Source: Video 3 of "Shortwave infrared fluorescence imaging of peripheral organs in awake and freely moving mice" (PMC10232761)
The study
The authors inject mice with shortwave infrared dyes and film them through the skin, without anaesthesia or restraint, using a fast InGaAs camera.

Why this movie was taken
To try four dyes at once in two cage mates filmed ventrally while free in an imaging chamber. Single merged view. Magenta: ICG, injected intravenously about 6 h before, to label intestines. Red: JuloChrom5 micelles, intravenous, 24 h before, for macrophage-rich organs (liver, bones, lymph nodes). Green: Chrom7 micelles, intravenous, 15-30 min before, for blood vessels. JuloFlav7 micelles, injected into the peritoneal cavity 30-45 min before, label the intraperitoneal space; their colour is not stated, presumably blue. Four lasers fire in turn; 1150 nm long-pass filter, 7.8 ms exposure per channel, about 30 merged frames per second. No clock. Scale bar 1 cm.

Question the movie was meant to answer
Can four labels be told apart in awake, moving, interacting mice, and where does each signal appear?

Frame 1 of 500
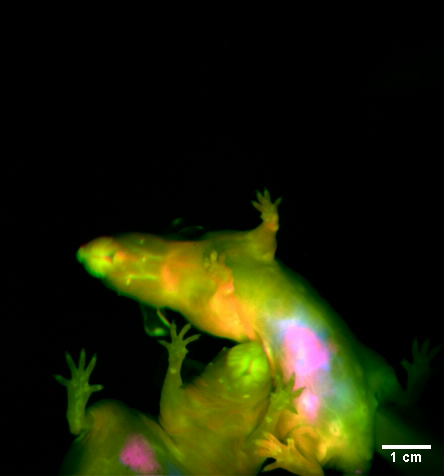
Two cage mates, awake and seen from below, carry four dyes that each mark a different route through the body. Hepatocytes are known to take ICG from blood and secrete it into bile, so by six hours it should lie in the gut lumen. JuloChrom5 micelles have had a day to be engulfed by macrophages of the liver, marrow and lymph nodes, while the recent Chrom7 micelles should still circulate. JuloFlav7 should spread through the peritoneal fluid. The test is whether these compartments stay separable as the animals move and interact.

The compartments are already partly distinct. Both mice hold ICG in compact abdominal patches, consistent with filled bowel loops; in the outstretched mouse a separate signal borders them, probably JuloFlav7 in the surrounding cavity. Chrom7 traces paired superficial vessels beneath its jaw and fills the well-perfused muzzles of both animals, as well as giving a diffuse signal through the skin and paws. JuloChrom5 contributes more strongly at the throat, forelimb base and hindquarters, but overlaps Chrom7 there, and neither liver nor individual nodes can be confidently outlined. The second mouse has its muzzle against its companion's flank, suggesting social investigation, though one frame cannot establish behaviour.

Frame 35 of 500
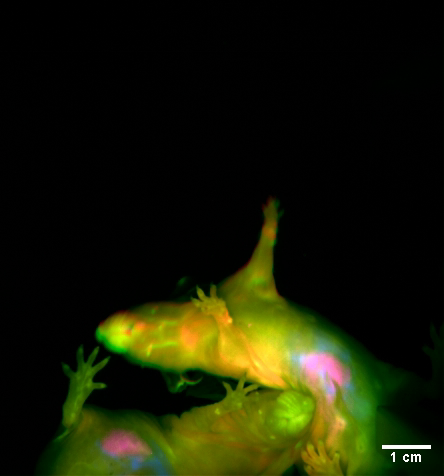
Over about a second the outstretched mouse uncrosses the forelimb on its companion's side, holds it extended as the head turns away, then folds it back across the chest before the head swings down again. It also lifts its near hind foot over its flank and lowers it. The companion slides its muzzle along the flank, from the groin toward the armpit and back, and steps one forepaw, which strengthens the case for social investigation. This is too fast for dye redistribution, so the changes reflect posture. The ICG-filled gut looks shorter as the trunk bends and limbs cover its tail-ward part, not because the bowel has emptied.

The labels travel with the anatomy. Chrom7 throat vessels stay visible while the head is turned, vanish for about 0.1 s as the folded paw and swinging head obscure them, then return. JuloChrom5 stays focal at the wrist, perhaps in macrophages of bone marrow. In the companion, presumed JuloFlav7 now emerges beside ICG as more belly comes into view, supporting a peritoneal compartment around the gut. A small ICG spot shows at the outstretched mouse's anus while its tail base is in view, which fits dye in faeces without proving it. Split edges on the moving muzzle and raised paw come from sequential laser exposures, not separate tissues.

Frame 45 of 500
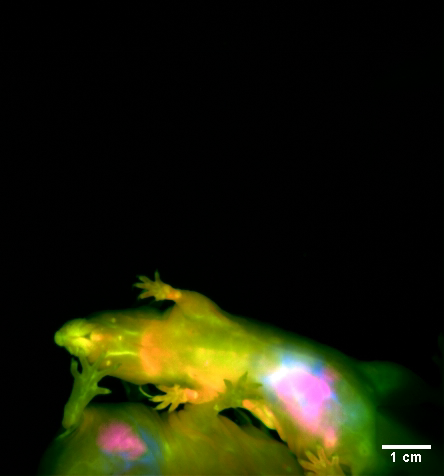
The outstretched mouse uncrosses its forelimbs in under 0.2 s, then straightens its trunk. The outer forelimb, still stretched to the side, swings forward in about 67 ms and plants beside the head; the forelimb folded across the chest then opens toward the companion. As the trunk straightens, the head moves forward. The companion's muzzle shifts along the flank and then withdraws from view, ending that contact, while the outstretched mouse's muzzle meets its companion's hind foot, perhaps to sniff it.

The ICG-filled bowel looks larger and brighter only as the trunk straightens and the companion's head leaves. More exposed belly and less overlying tissue probably explain this; secretion or peristalsis would be too slow. Presumed JuloFlav7 stays along its margin, but strong overlap there blurs the gut–peritoneum boundary. With the chest open, Chrom7 vessels run along both sides of the throat, and JuloChrom5 spans the neck base and marks both wrists. The neck signal may include lymph nodes, although salivary glands lie there too.

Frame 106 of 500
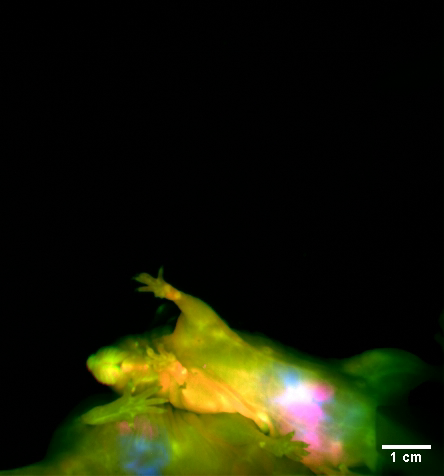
The outstretched mouse keeps investigating its companion: over about two seconds it bends its neck to bring its muzzle along the companion's hind foot to the belly, extends its head past the foot, then pulls back. It draws one forelimb across its chest early on and keeps it there. The repeated contact strengthens the case for sniffing. Meanwhile the companion lowers its hind foot along its own flank.

Chrom7 throat vessels, probably superficial veins, and the JuloChrom5 band at the neck base fade from view as the neck bends, return as it straightens, and are partly hidden again at the end. Both labels therefore stay with anatomy.

In the outstretched mouse, the ICG mass now shows separate lobes, with presumed JuloFlav7 most distinct at its head-ward edge. Trunk bending probably shifts neighbouring bowel loops and the overlying tissue. The companion shows less ICG and more JuloFlav7 as its hindquarters move, so the two compartments separate better there; a roll explains this better than dye transport.

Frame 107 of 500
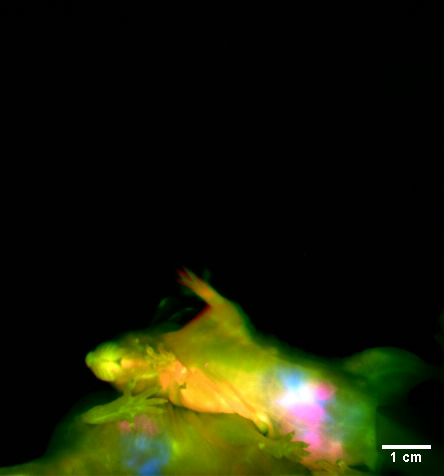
The outstretched mouse sweeps its free forelimb tail-ward while the rest of its body barely moves, a fast muscle-driven stroke. In one frame, about 33 ms, the paw travels roughly 0.7 cm, or some 20 cm/s, as its splayed digits draw together. Shoulder retractors such as latissimus dorsi probably pull the limb back, but one frame cannot tell grooming from pushing off or repositioning. The other forelimb, the head and the companion's hind foot stay put, so this is not a whole-body turn.

The moving limb shows JuloChrom5 on its head-ward edge and Chrom7 on its tail-ward edge. Since the limb moves tail-ward, this fits JuloChrom5 being exposed slightly before Chrom7, not different tissues on the two sides. The focal wrist JuloChrom5 smears for the same reason. The withdrawn limb exposes more of the faint, Chrom7-edged ear beside the head. ICG and presumed JuloFlav7 remain essentially unchanged, so gut and peritoneal labels stay readable beside a fast limb.

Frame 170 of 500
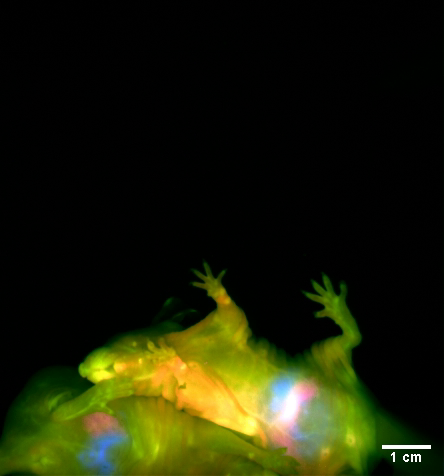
The outstretched mouse braces itself and resumes investigating its companion. Within the first third of a second it plants the swept forepaw and brings a hind foot forward beside its flank, digits spread on both; the hind foot shifts further forward, then both hold almost still. This favours repositioning over grooming for the earlier stroke, and probably gives a stable base while the neck moves. The muzzle then dips to the companion's hind foot and lifts slightly as that foot slides under its jaw. With the forelimb at rest, JuloChrom5 again forms a compact wrist focus and the split edges vanish, supporting the exposure-timing explanation.

In the outstretched mouse, the companion-side ICG lobes fade mainly over about 0.4 s, leaving a narrower band amid broader presumed JuloFlav7. The companion's forelimb hides the outermost lobe, but the inner ones fade in the open; trunk tilt or shifting bowel loops fit this speed, gut emptying does not. The companion moves too, exposing a clearer ICG patch beside JuloFlav7. Overlap persists in the outstretched mouse, so label separability depends on posture.

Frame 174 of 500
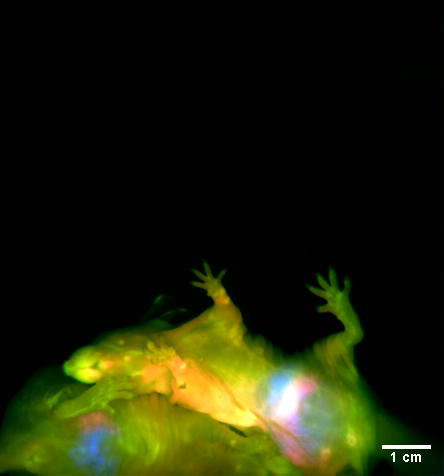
The outstretched mouse extends its neck again while its body stays braced. In about 0.13 s its muzzle advances roughly 0.3 cm past the companion's hind foot, but the planted forepaw barely moves and the chest shifts little. Neck extension therefore accounts for most of the reach, with the limbs probably acting as support. Its free hind foot edges outward only slightly. The small JuloChrom5 and Chrom7 foci beneath the jaw travel forward with the head, so they belong to head tissue.

Meanwhile the companion draws back the forelimb that overlapped the outstretched mouse's belly, uncovering an ICG-labelled band along that flank. The outermost bowel signal had therefore been masked rather than lost. The companion's own ICG patch narrows and dims while presumed JuloFlav7 remains clear beside it, which fits a slight roll or shifting loops. Close contact lets one mouse mask the other's labels.

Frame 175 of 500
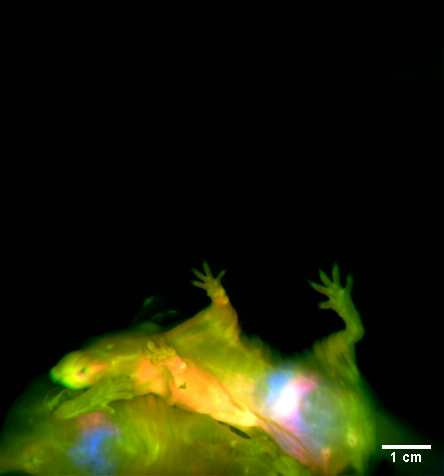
The outstretched mouse sharply speeds up its reach. In one frame, about 33 ms, its muzzle advances nearly 0.3 cm, about as far as over the previous four frames, and dips slightly toward the companion's flank. The ear shifts forward almost as far, so the whole head is moving. Neck and shoulder muscles probably drive this, since the planted forepaw holds still while the skin near the shoulder moves slightly forward; the hind foot edges outward again. This could be a quick sniffing reach or the start of a step.

Chrom7 now leads along the muzzle's front edge and JuloChrom5 trails in the small head foci, while the still wrist stays unsplit. Head and forelimb move in different directions, yet each shows Chrom7 displaced forward along its path, strengthening the exposure-order explanation. As the neck stretches, the two Chrom7 throat vessels travel with it: one pulls clear of the mouse's own folded paw, while the other slides behind the companion's toes. Neither has filled or emptied. ICG and presumed JuloFlav7 remain separable in the companion.

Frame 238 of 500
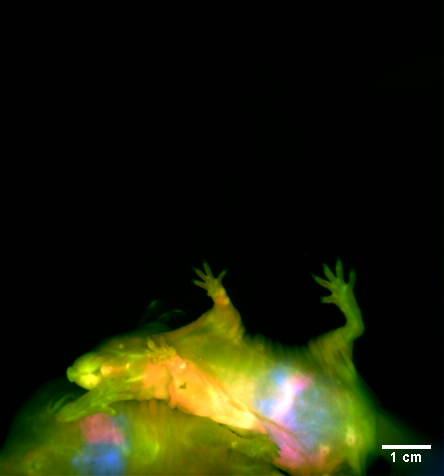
The outstretched mouse carries its reach about 0.1 cm further over the next 0.1 s, then draws its head back without taking a step, which favours a brief exploratory stretch over the start of locomotion. The muzzle retreats about 0.4 cm over the rest of the two seconds, slowing as it goes. The planted forepaw barely moves, and the hind foot settles early, so relaxing neck muscles probably account for most of the retreat. The muzzle's split edges vanish within about 0.1 s as the forward motion stops. The JuloChrom5 patch at the neck base shortens as the neck retracts, and the companion-side Chrom7 throat vessel comes back out from behind the companion's toes, so its disappearance was masking.

The companion's limb withdraws further early on, exposing more ICG along the outstretched mouse's companion-side belly. Its central ICG–JuloFlav7 overlap narrows later, probably as trunk tilt or breathing shifts the loops and overlying tissue. The companion's ICG patch enlarges early and stays distinct from neighbouring presumed JuloFlav7, so gut and peritoneal labels separate best in this animal.

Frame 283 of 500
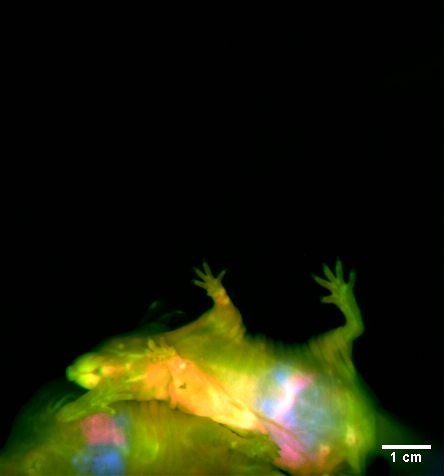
Both mice pause for about a second and a half, and only at the end does the outstretched mouse start to move its head again. Its planted forepaw, hind foot and crossed forelimb hold their places, as does the companion's foot beneath its jaw. Close contact therefore persists without fresh investigation, perhaps as rest or attentive stillness; body position alone cannot tell these apart.

The pause works as a natural control. With posture fixed, the Chrom7 throat vessels, JuloChrom5 neck and wrist signals, and ICG beside presumed JuloFlav7 all keep nearly the same pattern. This supports attributing the earlier rapid changes to movement and masking, rather than dye transport, though it does not rule out slow transport.

In the final frame, the outstretched mouse's muzzle gains a Chrom7 leading edge and its cheek and jaw foci split, with JuloChrom5 trailing, while the wrist stays unsplit. Neck muscles are probably starting another small forward reach, too early to call sniffing.

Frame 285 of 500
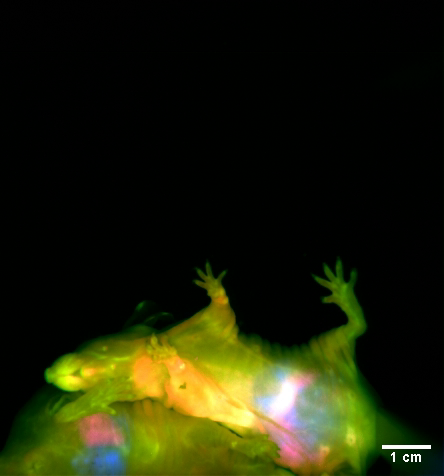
The outstretched mouse turns the slight head movement from the last note into a clear forward reach. Its muzzle advances about 0.45 cm in 67 ms, past the companion's still hind foot. Displacement falls off toward the body: the cheek foci follow the muzzle, the JuloChrom5 neck-base patch shifts about half as far, the elbow is drawn forward slightly, and the chest stays put. The neck and shoulder are therefore stretching over a braced trunk, with the planted paws as support. This resembles the earlier exploratory stretch; sniffing is likely but not shown.

As the neck lengthens, more of the JuloChrom5 patch is uncovered. The Chrom7 throat vessels are carried forward again: the companion-side one slides behind the companion's toes, while the other stays in view. The cheek focus splits less by the end, suggesting the head is slowing.

In the belly, ICG–JuloFlav7 overlap broadens and brightens at once. A breath or the pull on the abdominal wall probably presses labelled bowel and peritoneal fluid closer to the skin; dye transport is too slow. The companion's two patches stay distinct.

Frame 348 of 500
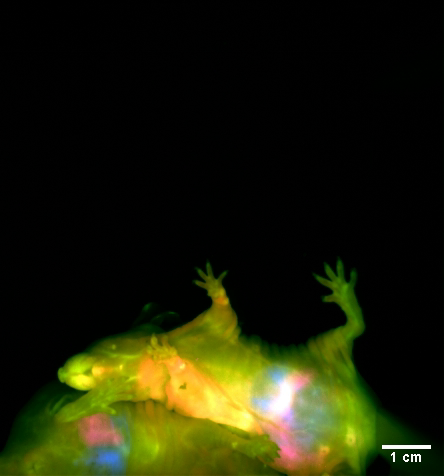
The outstretched mouse pushes its second reach about 0.1 cm further for 0.1 s, then ends it much as it ended the first, by drawing its head back over a braced body. The muzzle retreats nearly 0.4 cm over about two seconds, mostly in the first, then almost stops. The ear follows while both forepaws and the hind foot hold, so neck muscles are probably easing the head back. Again no step follows, which supports a brief exploratory stretch.

The JuloChrom5 neck-base patch shortens at its head-ward edge as the neck retracts. The companion-side Chrom7 throat vessel slides back out from behind the companion's toes, as it did after the first reach, so its coming and going tracks neck position, not blood filling. The muzzle's Chrom7 leading edge also disappears, as expected when motion between exposures stops.

In the belly, ICG–JuloFlav7 overlap fluctuates without steady change, and JuloFlav7 ends clearer at its head-ward margin. Breathing and relaxing flank skin, whose folds soften, are likely causes. The companion's two patches stay distinct.

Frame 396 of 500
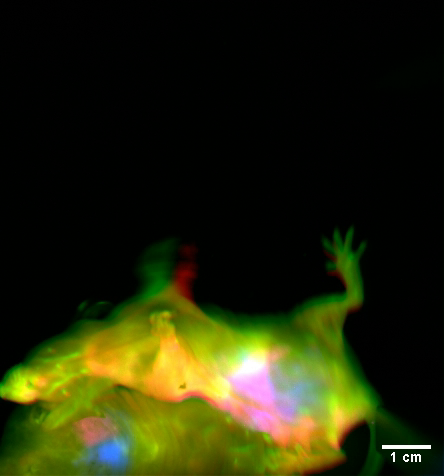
After about 0.8 s of stillness, the outstretched mouse reaches again in three bursts, and in the last the body follows the head. The muzzle moves forward about 0.3 cm, slips back slightly over 0.3 s, advances another half centimetre in about 0.1 s, eases back, then surges to the edge of view, roughly 1.2 cm beyond its starting place. The forepaw stays planted until the last surge, then swings head-ward as the chest, belly and hind foot shift too. Shoulder and trunk muscles are probably carrying the body into a step or postural turn; one limb swing does not establish walking.

The swinging paw shows Chrom7 well ahead of JuloChrom5, again matching exposure order. Similar offsets along the flank and hind foot show the trunk moving away from the companion as well. The extending neck uncovers more of the JuloChrom5 neck base, and by the last frame both Chrom7 throat vessels.

The ICG–JuloFlav7 region travels head-ward with the abdomen, and more ICG shows along its companion-side edge, probably through tilt and unmasking. Its overlap cannot be read strictly as shared tissue here, because the moving trunk misaligns the channels. The companion's foot shifts slightly, but its two patches stay distinct.

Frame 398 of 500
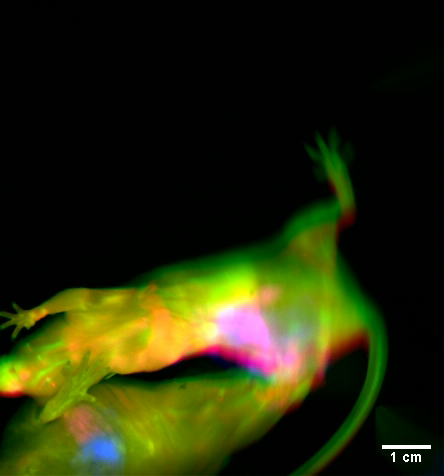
The outstretched mouse plants its swinging forepaw beside its head and whips its hindquarters away from the companion, so the last note's movement becomes a stepping turn. The hind foot travels about 0.7 cm in the first 33 ms and about 1.3 cm in the next, while the muzzle moves little. Trunk muscles and the unseen hindlimb probably swing the pelvis around the braced forequarters. The tail sweeps into view and a gap opens between the flanks. The companion briefly shows a paw, probably a forepaw, at that flank, and its foot beneath the jaw spreads its digits; whether it pushed its cage mate away is unclear.

The mouse's bright belly overlap breaks up as Chrom7 shifts ahead of ICG along the path of motion. JuloChrom5 and presumed JuloFlav7 trail at the flank, so this is exposure timing rather than true separation of gut and peritoneum. The planted paw stays unsplit, and the slower companion keeps its two patches distinct.

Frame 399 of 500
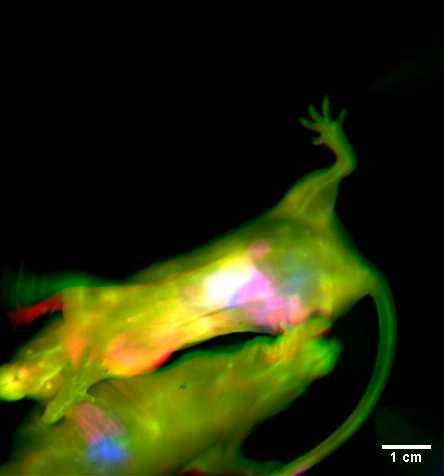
The outstretched mouse carries its hindquarters farther from the companion, but the swing is now being braked as the forelimb takes over. In about 33 ms its ankle and tail base each move roughly 1 cm, while the muzzle shifts only slightly. The outer hind foot sharpens with its digits spread, so it is slowing, perhaps before landing. The planted forepaw now moves fast: its Chrom7 image lies about half a centimetre ahead of JuloChrom5, away from the companion. Alternating limb motion fits a stepping turn; the forepaw braced only briefly.

The departing pelvis uncovers the companion's muzzle, and at the groin the companion's forepaw lies beside the outstretched mouse's own near hind foot, which is the brighter of the two. The companion was therefore probably investigating that region, though a push remains possible. Chrom7 leads along its muzzle, so its head is moving too.

As the pelvis slows, the belly's bright overlap returns, supporting exposure timing as the cause of its breakup. Distinct ICG lobes and a faint presumed JuloFlav7 area near the pelvis remain, so some separation there is anatomical.

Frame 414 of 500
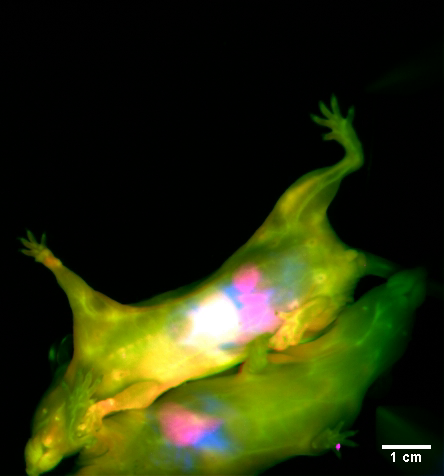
The outstretched mouse completes its stepping turn and braces wide, while the companion walks after its departing hindquarters. Within 67 ms the swinging forepaw lands out to the side; it and the outer hind foot then stay nearly fixed. The opposite forelimb unfolds head-ward over about a third of a second as the head swings toward the companion. The companion's trunk advances about 1.5–2 cm over a near-stationary hind foot, which is probably propelling it. Its muzzle passes the groin to reach the tail base, favouring pursuit and anogenital sniffing over a push.

With the trunk slowed, presumed JuloFlav7 appears between the ICG lobes, like peritoneal fluid between bowel loops, and the bright all-channel belly overlap becomes large. Chrom7 vessels sharpen in the stretched armpit and thigh, and wrist JuloChrom5 is compact again. The companion's ICG patch emerges whole beside JuloFlav7.

Two ICG signals lie outside the bowel. At the start, the outstretched mouse's whipping tail briefly shows an ICG streak far from its base, perhaps dye left at an injection site. An ICG-like speck then arrives with the companion's landing forepaw, where none lay a frame before, so it probably rides on the paw; its origin is unclear.

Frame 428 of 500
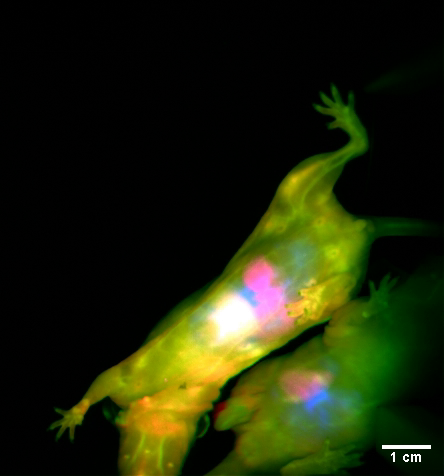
The companion walks on past its cage mate's tail base, while the outstretched mouse turns its forequarters toward it. The companion's abdomen advances about 2.5 cm in just under half a second. One forepaw swings and plants beyond the groin; a hind foot stays planted under its cage mate's jaw, stretches out behind, then lifts and swings forward, a stance-to-swing transition. Its muzzle leaves view without stopping, which weakens my pursuit and anogenital-sniffing reading; it may simply be passing.

The outstretched mouse steps its far forepaw head-ward by over 3 cm, then swings its head about 2 cm toward the companion. Its hind feet barely move, so the trunk straightens over braced hindquarters. The turned neck exposes JuloChrom5 and paired Chrom7 throat vessels again.

Its ICG lobes and intervening JuloFlav7 persist, supporting anatomical separation. The companion's ICG dims beside broader JuloFlav7, probably from trunk tilt. The ICG-like speck holds its place while the forepaw stands, shifts slightly as the paw lifts, and is gone from the floor a frame later, although the hind foot landing beside it leaves that spot uncovered. It therefore probably left with the paw, as attached dye would.

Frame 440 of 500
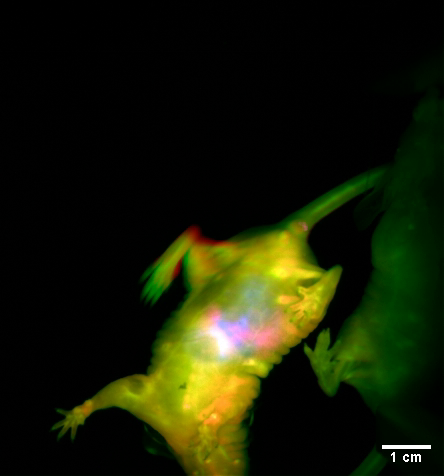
The outstretched mouse gathers its body for a step while the companion moves off, ending their contact. In the first quarter-second its forequarters shift toward the companion's side, and its near forepaw appears planted beneath the chest. Its far hind foot then lifts and swings head-ward about 4.5 cm in roughly 0.13–0.17 s, while the far forepaw and near hind foot hold. Hip and trunk flexors probably drive the swing; flank skin buckles as the trunk shortens. Chrom7 leads JuloChrom5 along the foot, again matching exposure order.

As the trunk bends, the bright belly overlap shrinks and JuloFlav7 spreads between separating ICG lobes, probably because loops and overlying tissue shift. The ICG spot at the anus is visible again and still fits faecal excretion, without proving it.

The companion lands its swinging hind foot and carries its trunk past it, which supports passing over pursuit. Its ICG and JuloFlav7 vanish within about 0.25 s as the hind limb swings across the belly and the trunk enters the edge of the field. There JuloChrom5 fades relative to Chrom7 on every structure that passes, so weak light from some lasers, with masking by the limb, explains the loss; the dyes have not cleared.

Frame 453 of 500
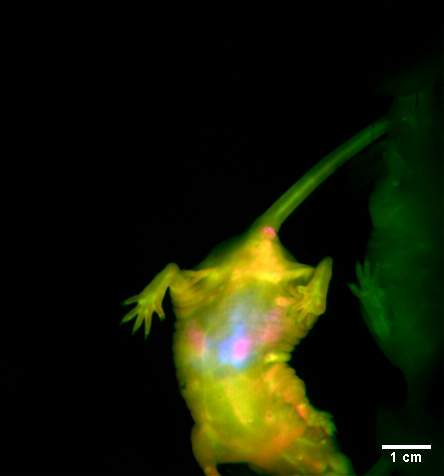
The outstretched mouse turns its gathered posture into a stepping turn toward the companion's side. Its far hind foot lands within 67 ms, then the forelimb on the same side lifts and swings inward about 3 cm. With that limb near its head, the near forelimb unfolds from beneath the chest and reaches outward. Hind foot landing followed by same-side forelimb lift resembles the lateral-sequence walk, which mice show only occasionally on treadmills (PMC4763020); one limb pair in a turn cannot establish the gait. Both hind feet then hold while trunk muscles bend the forequarters, folding the inner flank.

The belly's bright overlap dissolves within about 0.2 s, before most of this bend, leaving a central ICG lobe within JuloFlav7 and others toward each flank. Shifting loops and pressure on the belly wall probably separate the compartments. The ICG spot stays at the anus, consistent with faeces there.

The companion steps its hind foot about 1.5 cm forward. Its muzzle comes into view for about 0.25 s near its cage mate's tail, then withdraws; a brief sniff there or along the chamber is possible. The planted foot lacks JuloChrom5 as the trunk does, again as expected in the weak edge light.

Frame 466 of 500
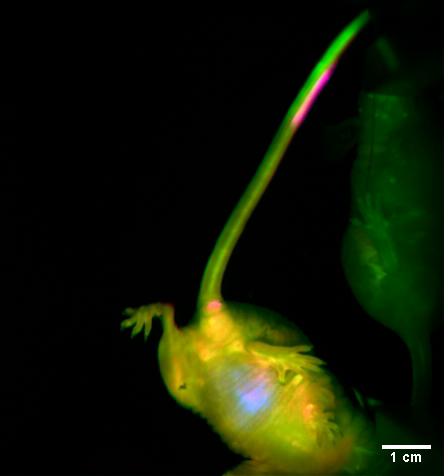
The outstretched mouse walks on through its turn, passing support from one hind foot to the other. Its near forepaw stays planted while the pelvis advances about 1.9 cm head-ward, fastest in mid-interval. The near hind foot then swings inward and settles beneath the belly, Chrom7 again leading JuloChrom5. The far foot's heel rises over nearly fixed toes, probably as ankle extensors push off.

Drawn along, the tail brings its ICG streak back into view, roughly 1.5 cm long. Strong Chrom7 overlaps it and extends farther toward the tip; the two look side by side only in the fastest frames, when motion splits the exposures. Both are probably dye left by tail-vein injections: ICG normally leaves mouse blood quickly for liver and bile (PMC11676035), so a streak after six hours suggests leakage. Not every ICG signal therefore marks bowel.

The far-flank ICG lobe disappears and the central one dims within JuloFlav7 as the trunk twists, probably masking the loops. The ICG spot travels with the anus.

The companion swings its hind foot about 1.3 cm head-ward. Faint JuloChrom5 returns near its thigh, supporting weak edge illumination rather than label loss.

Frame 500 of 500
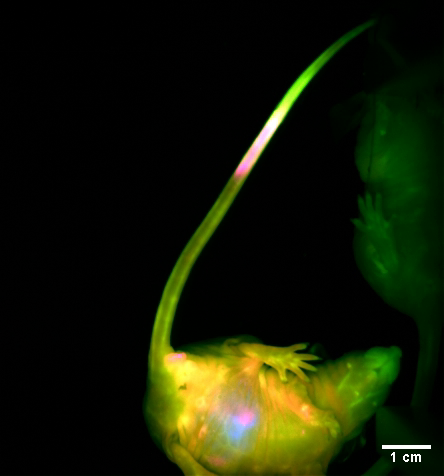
The outstretched mouse finishes its turn by pivoting over its planted near hind foot, then reaches its head toward the companion's hindquarters. The far hind foot lifts within about 0.2 s as the pelvis swings roughly 1 cm, then settles; near hind foot and forepaw stay put. Neck muscles then probably bring the muzzle out of concealment and carry it toward the companion's tail base, uncovering Chrom7 throat vessels. Renewed investigation is likely, but contact is not shown.

With the pelvis nearly still, belly signal dims, then an ICG focus appears for about 0.1 s, fades, and returns within about 0.2 s to stay, ending sharply beside JuloFlav7. This coming and going fits breathing or trunk tension pressing a loop toward the skin; intestinal contraction is possible.

As the tail slows, ICG and Chrom7 stay overlapped along one segment, with Chrom7 continuing toward the tip. Shared residue still fits tail-vein injection.

The companion's muzzle comes into view again near its cage mate's tail, stays for about 0.8 s, then withdraws over a planted hind foot, so sniffing is possible. Its lost labels remain unreadable in weak light.

